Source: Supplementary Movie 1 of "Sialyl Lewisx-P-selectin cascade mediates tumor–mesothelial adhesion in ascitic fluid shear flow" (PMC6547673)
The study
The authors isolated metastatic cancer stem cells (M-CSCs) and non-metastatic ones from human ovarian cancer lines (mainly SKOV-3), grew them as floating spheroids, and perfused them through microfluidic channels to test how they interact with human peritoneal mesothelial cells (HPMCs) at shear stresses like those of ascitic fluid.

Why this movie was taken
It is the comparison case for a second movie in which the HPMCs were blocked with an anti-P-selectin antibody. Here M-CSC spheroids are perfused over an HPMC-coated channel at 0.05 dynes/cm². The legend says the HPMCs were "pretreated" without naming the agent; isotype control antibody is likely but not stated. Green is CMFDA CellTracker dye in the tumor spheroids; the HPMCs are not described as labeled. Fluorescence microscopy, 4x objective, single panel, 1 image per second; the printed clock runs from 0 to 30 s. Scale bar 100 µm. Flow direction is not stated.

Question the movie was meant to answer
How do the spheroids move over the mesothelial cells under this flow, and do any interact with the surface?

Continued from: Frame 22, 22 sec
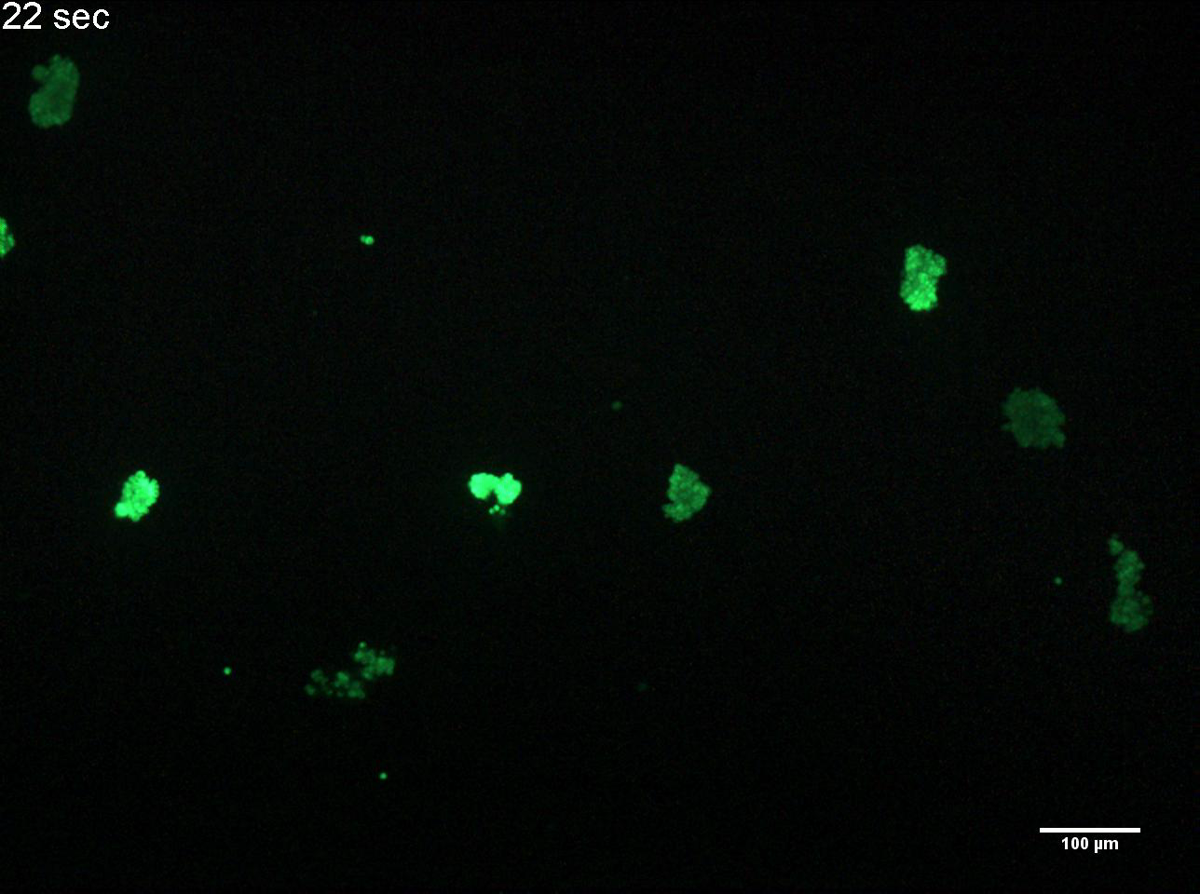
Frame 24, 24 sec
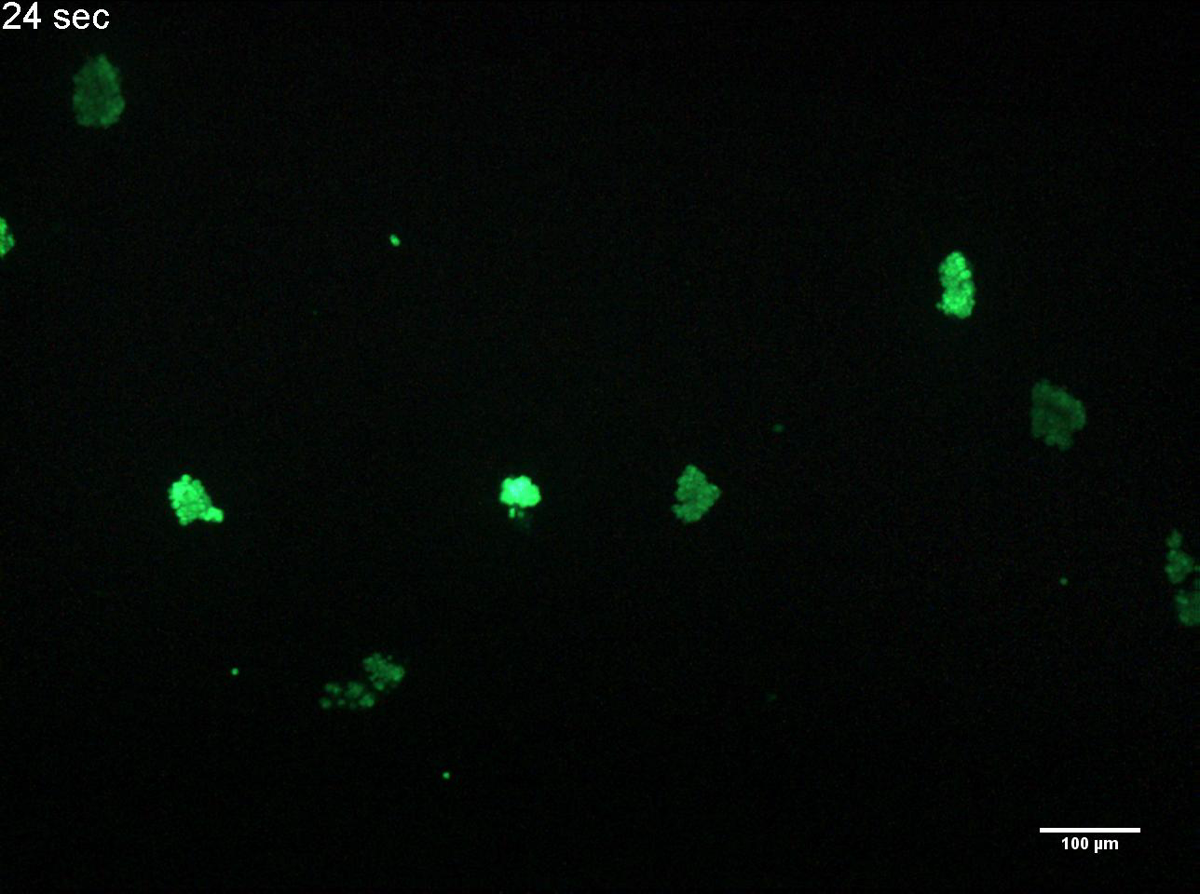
The large M-CSC spheroid at the upstream edge moves off, so its near-arrest was temporary rather than firm adhesion. It covers about 19 and then 24 µm and changes outline. Two drifting specks keep steady speeds (about 80 and 64 µm/s), so mesothelial contacts giving way, or a snagged lobe slipping free, is more likely than a flow surge.

Another spheroid is now slowed instead. The one just ahead of the very bright spheroid advances only about 4–5 µm/s with nearly the same outline, making it the best new candidate for a multi-contact hold. The bright follower goes the other way, speeding from about 21 to 35 µm/s as its protruding lobe swings from rear to front, consistent with rolling or tumbling.

The upstream loose aggregate and the downstream single cell creep about 5 and 3 µm/s, so both look dragged rather than locked. Only the edge cells stay fixed.

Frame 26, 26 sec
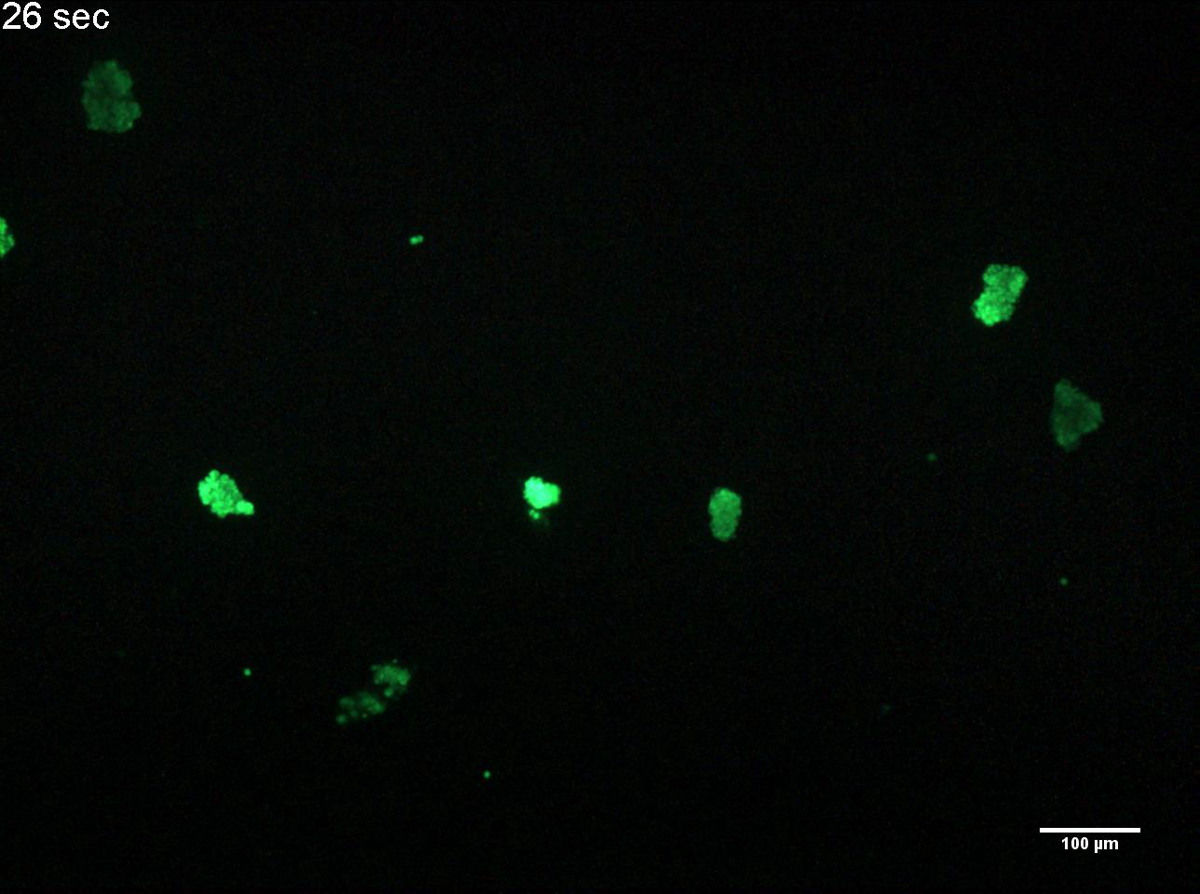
The large upstream-edge M-CSC spheroid slows again, from about 24 µm/s to 9, then 4, so its release was followed by renewed retardation, probably at the mesothelial surface. The bright follower slows from about 22 to 8 µm/s while its lobe stays in front, suggesting that new contacts stopped its turn. Two faint drifting specks still cover about 76 and 57 µm each second, so the stream has not stalled.

The spheroid just ahead of the very bright one, my multi-contact candidate, is coming loose. It moves about 13 and then 22 µm, sliding sideways and narrowing from a broad to an oval outline, as if an off-centre hold gave way, although tumbling over an uneven layer could do the same.

The downstream single cell does not measurably move, so I would now favour adhesion or lodging over steady dragging. The upstream-edge cells stay fixed, and the downstream loose aggregate leaves view. Large clusters thus tend to pause and release rather than arrest, which fits short-lived bonds without identifying them.

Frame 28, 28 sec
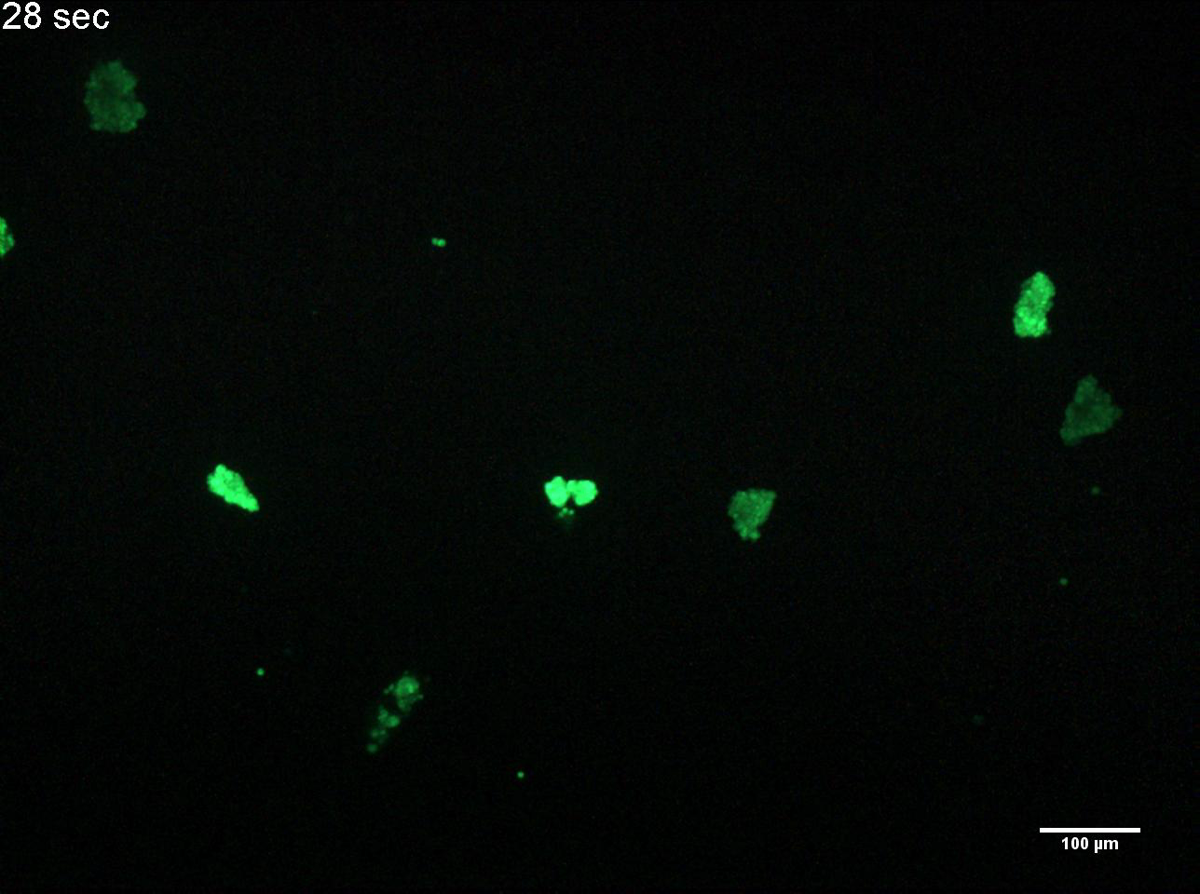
The mesothelial contact on the upstream loose M-CSC aggregate has probably shifted from its tail to its front. The trailing tip, which lagged in earlier pivots, now sweeps about 42 µm downstream and sideways in 2 s, while the front lobe covers only about 18. A tail tether giving way as the front brakes would fit, though an uneven body turning in shear could do the same.

The very bright spheroid resumes turning, its lobes separating along the flow as it moves about 12 and then 17 µm. The follower creeps only about 3–5 µm/s, yet its outline narrows, so I would soften my reading that contacts had stopped its turn. The large upstream-edge spheroid stays braked at under 2 µm/s without turning.

One drifting speck holds about 80 µm/s, but a fainter one slows from about 51 to 41, so flow may differ with height or position. The downstream single cell remains fixed, strengthening adhesion or lodging, as do the upstream-edge cells.

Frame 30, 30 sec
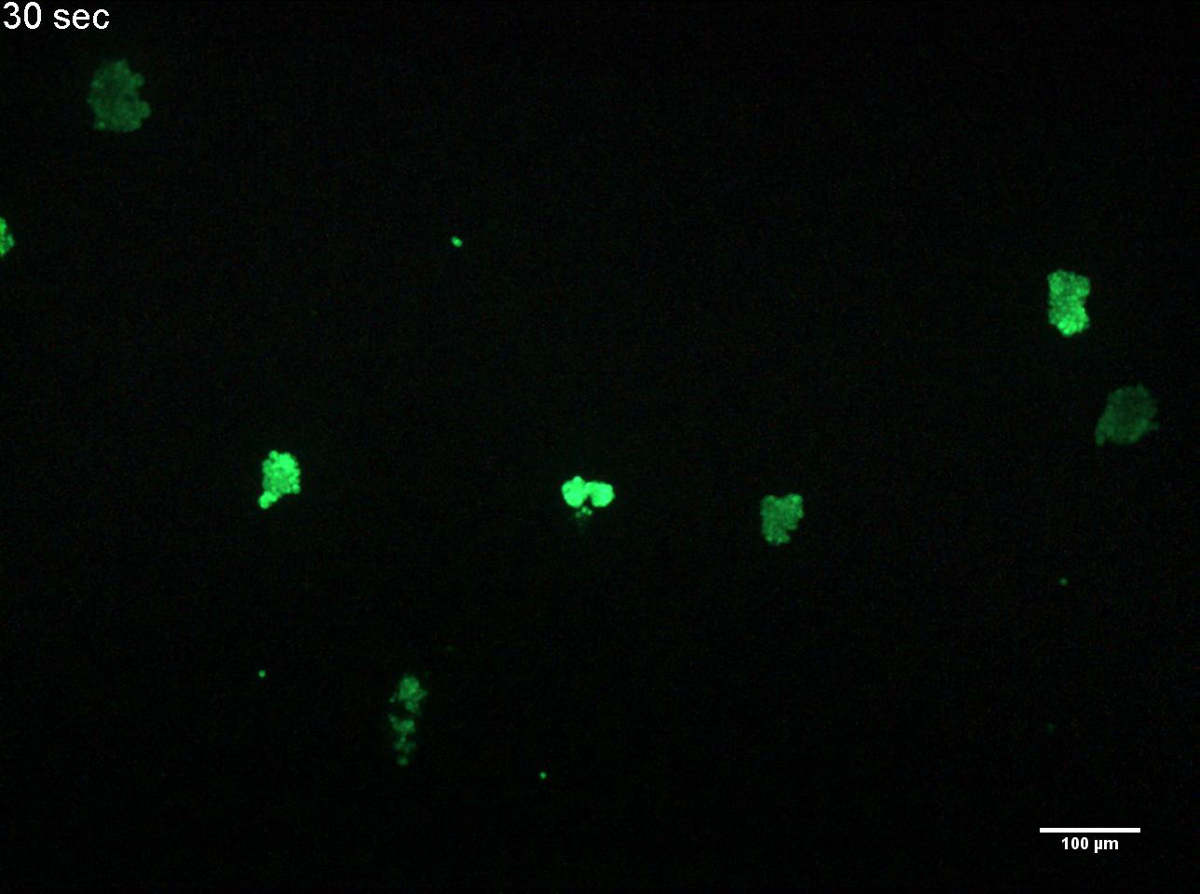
The mesothelial surface now appears to hold the upstream loose M-CSC aggregate by its front, supporting the shift of contact I suggested. The front advances only about 2–3 µm while the tail sweeps about 22 and then 8 µm, bringing the aggregate across the flow. A faint speck beside it covers about 75–85 µm each second, so the fluid there has not stalled. The tail's slowing could mean a second contact.

The bright follower moves off again, reaching about 24 µm/s as its lobe swings from front to rear, so that brake was temporary. The very bright spheroid slows from about 11 to 5 µm/s with its lobes unmoving, and the large upstream-edge spheroid creeps about 2 µm/s. The doublet and the fast single-cell-sized body now cover only about 9–10 µm/s, so small bodies have also slowed, probably by settling close to the layer.

By the end, the downstream single cell and the edge cells remain fixed, but large spheroids mostly brake, turn and release. That fits fast-dissociating bonds such as selectins, but snagging and friction remain possible; testing P-selectin's role needs the blocked comparison.

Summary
Ascitic flow carries shed ovarian cancer clusters over the mesothelium, and drag competes with any contact they make there. From 0 to 30 s, this flow carried the M-CSC spheroids in one direction as they changed speed and turned. At 6 s one large aggregate nearly stopped and another fell to about 11 µm/s; both sped up at 7 s. The large upstream-edge aggregate crept 1–3 µm/s at about 12–17 s, moved off at 23–24 s and slowed again. The loose upstream aggregate pivoted repeatedly. A downstream single cell slowed from about 13 µm/s over the first 7 s to under 1 µm/s over the last 8 s. The edge cells crept about 6 µm in the first 18 s, then stopped.

The brightest spheroid slowed from about 32 µm/s (0–7 s) to 18 µm/s (22–30 s), the middle one from about 34 to 12, and the rear one from about 29 to 12. One speck kept about 75–85 µm/s from 17 to 29 s, so a general loss of flow does not explain the later slowing.

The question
The movie answers this partly. The spheroids travel slowly and unevenly, turning as they go, and large ones mostly pause and release. Contact is likely but inferred, because the HPMCs are invisible. The best evidence is at 15–17 s, when the upstream-edge aggregate creeps about 1 µm/s while a doublet nearby covers about 60, and its release at 23–24 s while specks stay steady.

In the P-selectin-blocked movie, large spheroids average about 40–64 µm/s, mostly faster than the 12–34 here, consistent with P-selectin adding drag. One drifting speck there also runs faster (about 137 µm/s), so stronger flow could contribute. Blocked spheroids still turn and pause briefly, so pausing or turning alone does not identify P-selectin. With patient spheroids, six tracked clusters on Fc all kept moving at about 24–30 µm/s, whereas on P-selectin-Fc some stopped outright. M-CSC-enriched cells have been reported to adhere most often to P-selectin among the selectins, and blocking it most affected their interaction with mesothelium under flow [PMC7463917].

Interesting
1. Small bodies slowed smoothly: the doublet from about 60 µm/s to 9, and one single-cell-sized body from about 66 to 10, while a speck elsewhere stayed fast. Settling onto the layer, then contact, probably explains this. A small cluster slows similarly in the blocked movie, so P-selectin need not be the cause. Tracer beads at known heights and side-view imaging would test it.

2. The few-cell cluster near the pair probably joined it. The pair reached it at about 4 s, and by 7 s it lay between the pair's members with its bright tip intact. It then travelled and turned with them for over 10 s. Slowed clusters might gather others and grow. Overlap at different heights is now less likely, but firm adhesion is unproven; two dyes would help.

3. Spheroids drift sideways persistently: the brightest and rear ones by about 90–100 µm one way, the middle one by about 30 µm the other. Three drifting specks shift the same way as the first two, by about 60–100 µm, so slanted streamlines probably explain those. The middle one's opposite drift may reflect its shape or uneven contact. Rigid irregular particles and selectin blockade would help separate these.

